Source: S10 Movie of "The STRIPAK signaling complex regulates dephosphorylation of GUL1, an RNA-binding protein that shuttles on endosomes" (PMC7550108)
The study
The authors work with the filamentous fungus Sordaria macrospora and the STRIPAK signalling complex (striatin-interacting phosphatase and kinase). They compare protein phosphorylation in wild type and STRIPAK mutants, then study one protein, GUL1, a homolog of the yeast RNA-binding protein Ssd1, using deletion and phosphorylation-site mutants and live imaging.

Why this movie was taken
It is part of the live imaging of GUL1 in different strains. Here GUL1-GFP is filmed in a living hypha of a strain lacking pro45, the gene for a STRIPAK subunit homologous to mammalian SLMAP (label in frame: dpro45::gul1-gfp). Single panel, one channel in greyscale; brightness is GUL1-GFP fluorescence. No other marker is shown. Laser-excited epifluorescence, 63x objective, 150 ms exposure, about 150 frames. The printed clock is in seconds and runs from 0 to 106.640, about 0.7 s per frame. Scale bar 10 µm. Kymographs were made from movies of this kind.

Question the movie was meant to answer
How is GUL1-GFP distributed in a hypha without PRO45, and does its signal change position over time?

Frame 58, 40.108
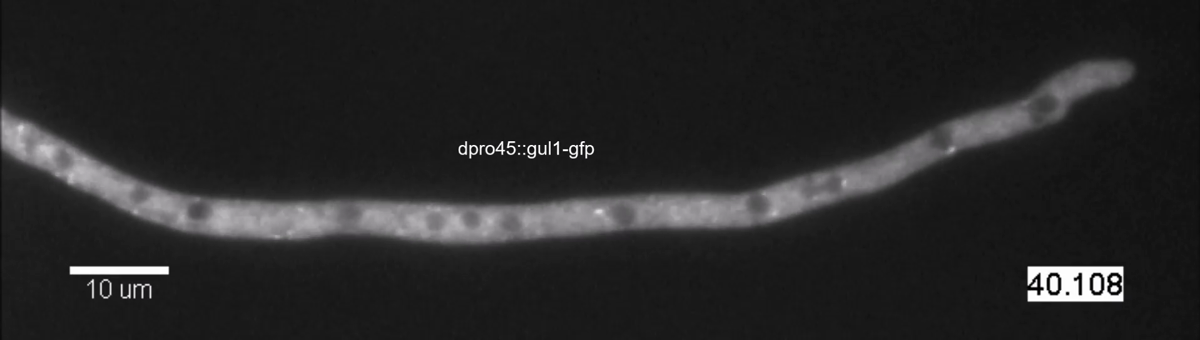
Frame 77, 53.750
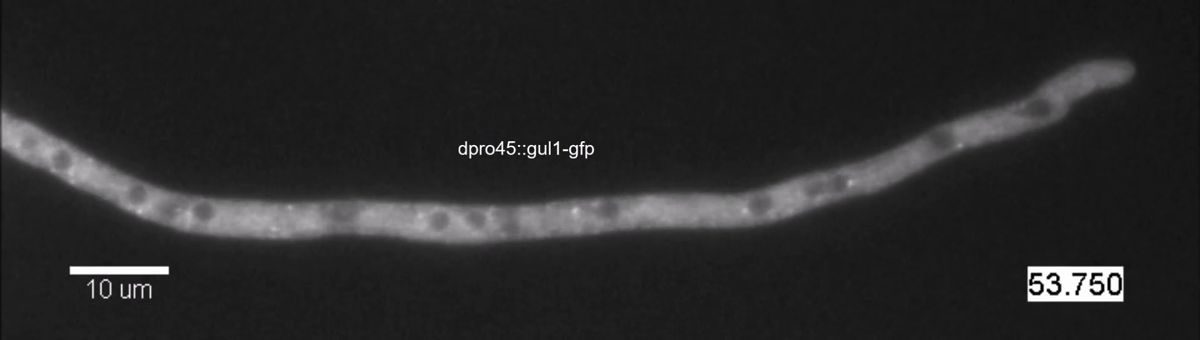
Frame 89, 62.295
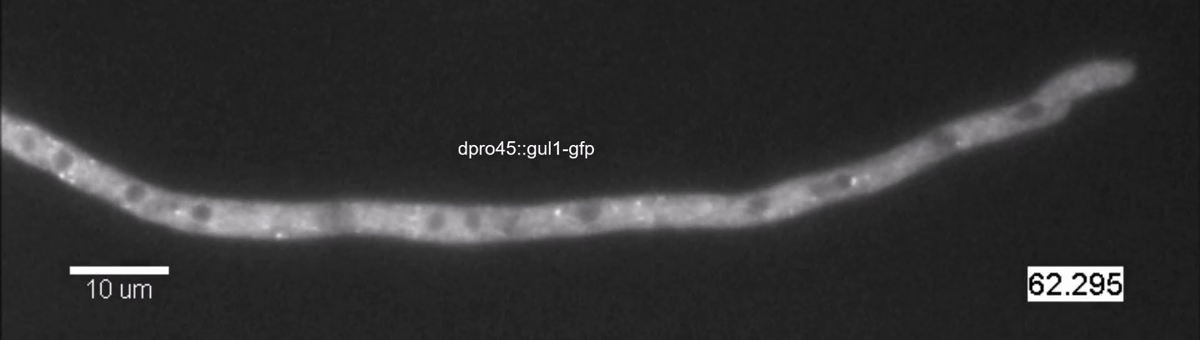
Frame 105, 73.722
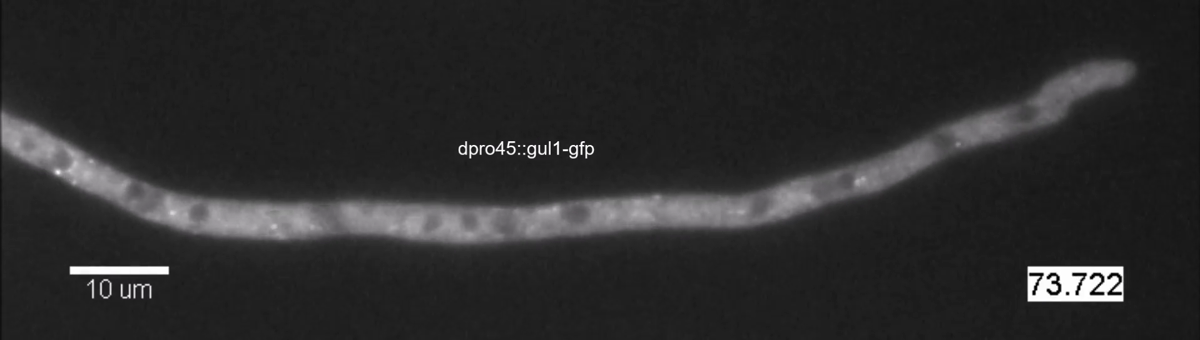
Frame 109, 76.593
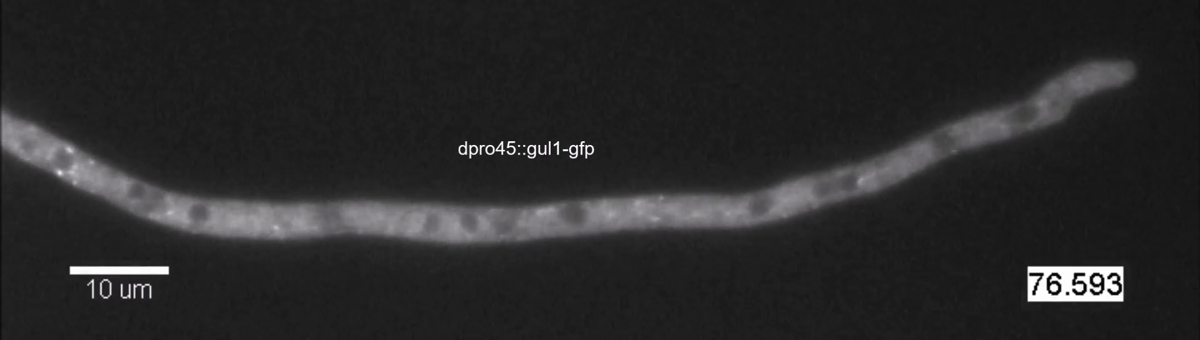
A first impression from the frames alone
A transported GUL1 punctum may park at one face of a dark body and use a lasting docking site there. Seen: a punctum runs about 6 µm toward the tip and stops at the forward side of this body at about 38.6 s. A punctum is seen at or within about 1 µm of that face in many later frames (40, 42, 54, 67, 73, 78, 90-106 s), including after the focus change at 90 s, with dim intervals. The body itself hardly moves. Inference: if it is one particle or one repeatedly occupied site, GUL1 is delivered to a discrete docking place, perhaps a nuclear-envelope, ER or microtubule-organising site, and held for over a minute. SLMAP-like proteins are known at the nuclear envelope and ER, so docking without PRO45 would mean PRO45 is not the dock. Identity across the dim intervals is not proven.

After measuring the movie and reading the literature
A GUL1 dot stays beside a nucleus-like body
In one fungal hypha lacking PRO45, a bright GUL1 dot lingers for over a minute beside a dark, probably nuclear, body, but the run that was said to bring it there was not found, the dot is not fixed to the body, and the paper already reports GUL1 close to nuclei.

GUL1 is an RNA-binding protein that rides on endosomes along microtubules. The first reader saw a GUL1 dot run about 6 µm toward the tip, stop at the front of a dark body, and stay at a docking site.

The run was not found. A dot is there by frames 34-35 (about 23 s), and an earlier one slid past in frames 10-22. A search for a tipward run ending there at frames 44-57 gave nothing above chance, while real runs elsewhere stood out clearly. What happens near 38-40 s is a brightening of a dot already in place. Nor is the dot locked to the body: it ranges over 1.9 µm while the body barely moves, and their short-term movements are uncorrelated.

The staying is real. From frame 35 to the end a dot sits 2.14 ± 0.21 µm from the body's centre and is the brightest local spot in 112 of 117 frames, about twice the rim contrast. The five exceptions are out of focus. After the refocus at frame 128 the dot is about 0.7 µm away, so it may not be the same one.

Of the 15-16 dark bodies, I followed two, both chosen because a dot was visible. Beside the second, a dot stays at the forward face for about 68 s while both advance about 3.1 µm. Their frame-scale movements are only weakly coupled (r = 0.22), so shared drift is possible. Across the hypha, moderately bright long-lived dots lie near bodies more often than chance (28 of 38), but the bright ones do not (7 of 16), and bright short-lived dots do. A lasting stay is therefore not reliably tied to bodies. In S1, with PRO45 present, GUL1 signal lies ahead of one marked moving nucleus for part of the sequence and behind it at other times.

The dark bodies are probably nuclei, by comparison with Fig 6, but unmarked here. A GUL1 particle lingering near a nucleus, perhaps at the spindle pole body, is narrowly favoured over an ordinary cortical pause; Rab5 particles also park for long periods.

The paper already reports GUL1 close to nuclei and suggests spindle pole bodies; Neurospora GUL-1 gathers perinuclearly under stress. S6 Fig, made from such Δpro45 movies, scores only movement. What remains new is small: how long a dot lingered in one hypha without PRO45. Docking, its mechanism, and any role of PRO45 are untested.

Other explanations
1) Ordinary long pause or trapping at the cortex, in the narrow gap between a large body and the wall at a step in width; about 38%. For: cortical edge, wandering uncoupled from the body, Rab5 puncta also stay put, long-lived bright spots far from any body (x about 283, 6.6 µm away), no enrichment at threshold 25. Against: the second spot advances about 3 µm with its body, though drift of the cytoplasm could carry both (r = 0.22).
2) Several particles succeeding one another; about 10%, can combine with either. For: brightening at frames 54-60, shift at refocus, earlier spot in frames 10-22. Against: smooth track in between.
3) Stress-type GUL1 aggregate on perinuclear ER, as in Neurospora; about 5%. For: known biology, long laser exposure. Against: no ER marker or stress control.
4) Rim contrast, compression or focus artefact; under 2% for this spot (33 vs 15, survives refocus). Focus does explain the dim interval 121-127, and rim contrast may explain the threshold-18 enrichment.

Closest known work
Nearest, opened: PMC7550108 (source): GUL1 puncta close to nuclei, SPB proposed, with H2A marker and PRO45 present. Same protein and place. Left as new: only the duration (over a minute) beside one dark body, and one spot ahead of a second, in one hypha without PRO45.
PMC10512220 (Neurospora GUL-1, opened at passages): GUL-1 aggregates traffic on microtubules and associate with perinuclear areas under stress (citing Herold et al. 2019, which I did not find or open); over 75% on ER in nitrogen starvation. Differs in static counts, species, no PRO45 loss.
PMC8468769 (title and abstract only): STRIPAK protein SCI1 around the nucleus, a nucleoporin as possible anchor; not about GUL1.
PMC4148197 (title and abstract only): review of early endosome motility in fungi; nothing on GUL1.

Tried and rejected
The 6 µm tipward arrival: nothing above null at the stated time, while the same search found runs elsewhere. Tip-side arrival at frame 34: within its null. Rigid tethering of the first spot: displacements uncorrelated with the body. First body-distance survey discarded because edge pixels were taken for bodies. General enrichment of long-lived spots at bodies: present at threshold 18, absent at 25, while transient spots are enriched at 25, so not claimed. S1: signal ahead of the nucleus only in part of the sequence. Search for leading SPBs in hyphae gave no direct paper.

